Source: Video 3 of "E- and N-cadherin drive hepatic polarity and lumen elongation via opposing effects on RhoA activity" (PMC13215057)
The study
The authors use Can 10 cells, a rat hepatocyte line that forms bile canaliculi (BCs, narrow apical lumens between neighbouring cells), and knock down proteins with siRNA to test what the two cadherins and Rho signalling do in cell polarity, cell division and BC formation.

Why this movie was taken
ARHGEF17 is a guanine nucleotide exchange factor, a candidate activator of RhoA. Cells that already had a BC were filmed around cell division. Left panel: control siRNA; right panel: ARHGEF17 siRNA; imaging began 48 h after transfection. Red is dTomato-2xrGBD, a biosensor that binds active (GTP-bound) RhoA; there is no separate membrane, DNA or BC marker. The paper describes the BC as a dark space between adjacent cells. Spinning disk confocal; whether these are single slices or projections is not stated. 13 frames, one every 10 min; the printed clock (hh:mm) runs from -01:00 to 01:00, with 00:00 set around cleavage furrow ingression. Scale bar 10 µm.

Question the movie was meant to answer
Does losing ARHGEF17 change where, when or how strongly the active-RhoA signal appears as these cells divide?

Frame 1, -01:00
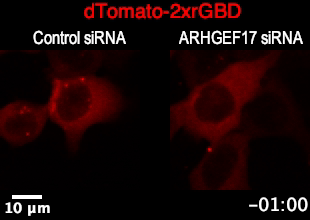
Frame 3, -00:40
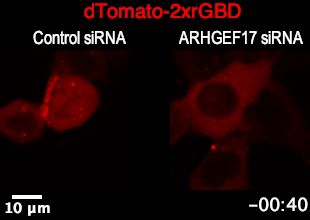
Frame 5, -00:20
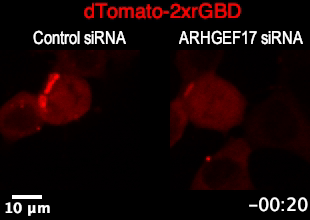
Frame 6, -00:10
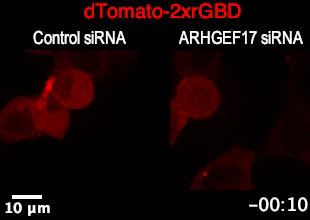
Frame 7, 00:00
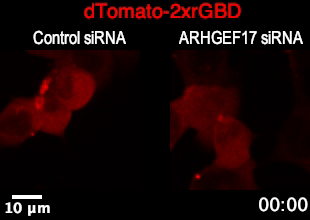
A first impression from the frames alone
In the depleted cell a sharp Rho band exists only around mitosis. Seen: there is at most a faint rim at -01:00. A line 4 to 5 µm long appears as the nuclear barrier is lost, sharpens at -00:20, thins at -00:10 and 00:00, and then disappears as a line. The control has its band before, during and after division. Inference: two inputs may feed this cortex, an ARHGEF17-dependent one that maintains the band in interphase and a mitotic one, perhaps Ect2, that can briefly replace it. Residual ARHGEF17, rounding that turns the membrane edge-on, and focus shifts are alternatives.

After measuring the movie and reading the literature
Rho line in ARHGEF17-depleted cell isn't mitosis-only
In the one liver cell filmed after depletion of the Rho activator ARHGEF17, a short sharp line of Rho sensor appears at the old canaliculus site as the cell rounds up, but that site stays brighter than the rest of the cell, only blurrier, for the hour after division, so the signal is not limited to mitosis.

One ARHGEF17-depleted cell was filmed, with no membrane marker, so the cause of its Rho line cannot be tested here. What can be tested is the claim that the line exists only around mitosis.

The line is real. At -30 min, as the nuclear barrier disappears, a streak appears at the upper-left cortex, where the authors' arrow marks the bile canaliculus (BC). At -20 min it is about 5 µm long and peaks at 126 against 77 just inside. A fixed-length line test, compared with the same line slid over the rest of the cell, gives 0 of 3 frames enriched before mitosis and 3 of 4 in frames 4-7. The first reader's 'before' and 'during' therefore stand.

'Only' does not. The site exceeds every null line in 6 of 6 later frames, at 1.67-2.01 times median cytoplasm, compared with 1.63 at the sharpest mitotic frame. This needs care. Raw brightness there is nearly flat throughout, and the later ratio rises mainly because the cytoplasm dims. Contrast with the adjacent cytoplasm and ridge strength are highest at -20 min, and the later signal is broader. As a sharp line it does disappear, until a streak at +60 min. Neighbour overlap or thick cytoplasm could contribute to the late patch.

The control has its band in all 13 frames by eye and is also strongest at -20 min; an unperturbed cell in Video 1 is similar. The depleted cell thus resembles a weaker control. Cell area and plane change sharply at -30 to -10 min, which may sharpen an oblique contact.

The source paper carries the stronger evidence. Fig. 7C shows this cell. Fig. 7D averages 27 depleted cells: BC signal about 1.8 times cytosol before division, about 2.0 at -10 min and 1.8-1.9 after, not significant. On average the BC signal is present at all times, with at most a small bump. The authors conclude that depleted cells fail to raise RhoA, and suggest other GEFs only at the midbody.

A mitotic Ect2 input is plausible: Ect2 activates cortical RhoA in prometaphase HeLa cells. Nothing here tests it, and continued signal after division is not its expected signature. Residual ARHGEF17 with a change of geometry is simpler, but also inferred; knockdown was shown on overexpressed protein in HEK293T cells.

Verdict: the mitotic line is confirmed in one cell; 'only around mitosis' is contradicted in that cell and by the plotted population mean; the two-input idea is unsupported, not excluded. Low interest.

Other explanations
1. A real small mitotic Rho rise at the BC from Ect2 or another GEF; about 15%. For: appears as the nuclear barrier is lost; 0 of 3 earlier frames enriched; frame-5 contrast is the highest; Ect2 raises cortical RhoA in prometaphase HeLa cells. Against: signal stays raised in 6 of 6 later frames; sampled cortex elsewhere has no rim; mean rise over 27 cells is n.s.. Decisive test (Ect2 depletion, membrane-normalised sensor) not available.
2. Focus/section change alone with no Rho enrichment; about 10%. For: area and position change at frames 4-6. Against: sampled rims elsewhere on the same rounded cell show no line.
3. Neighbour overlap, or thicker cytoplasm squeezed at the contact, giving the broad late patch; about 15%. For: late FWHM 6-7.5 px and low local contrast. If true, persistence of RhoA after division would not be shown in this cell, and my main counter-evidence would rest on Fig. 7D. Not separable without a membrane or volume marker.
4. Noise, saturation or bleaching: rejected. Frame-5 line is 1.34 times the highest null line; its pixels peak at 147 of 255.

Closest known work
Nearest: the source, PMC13215057 (opened): same cell and site, plus a 27-cell time course; what is left is only the undiscussed change in sharpness in one cell. PMC3763371 (opened): Ect2 leaves the nucleus in prophase and activates cortical RhoA in HeLa; same stage, but no canaliculus or ARHGEF17. PMC4359025 (opened): fly Pbl/Ect2, small junctional pool in interphase, cortex at mitotic entry; different system, no Rho sensor at a lumen. PMC8445605 (opened): the sensor, at the HeLa cleavage furrow. PMC3866089 (search result only): asymmetric apical inheritance in hepatocytes. My searches found no other paper on BC Rho in mitosis after ARHGEF17 loss.

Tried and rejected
Cytoplasm ROIs in frames 9-13 of a check fell partly on nucleus (ratios 2.2-3.5); discarded. Peak/inside near 2 in frames 1-3 is invalid because the inside sample is dark nucleus; the ridge values there (32-38) have the same fault. Whole-frame peak search caught the clock text. Cortex windows in a check were larger in late frames, which favours high maxima; repeated with a fixed 10 px line and a sliding null, with the same result. The same test finds the control band in 11 of 13 frames.

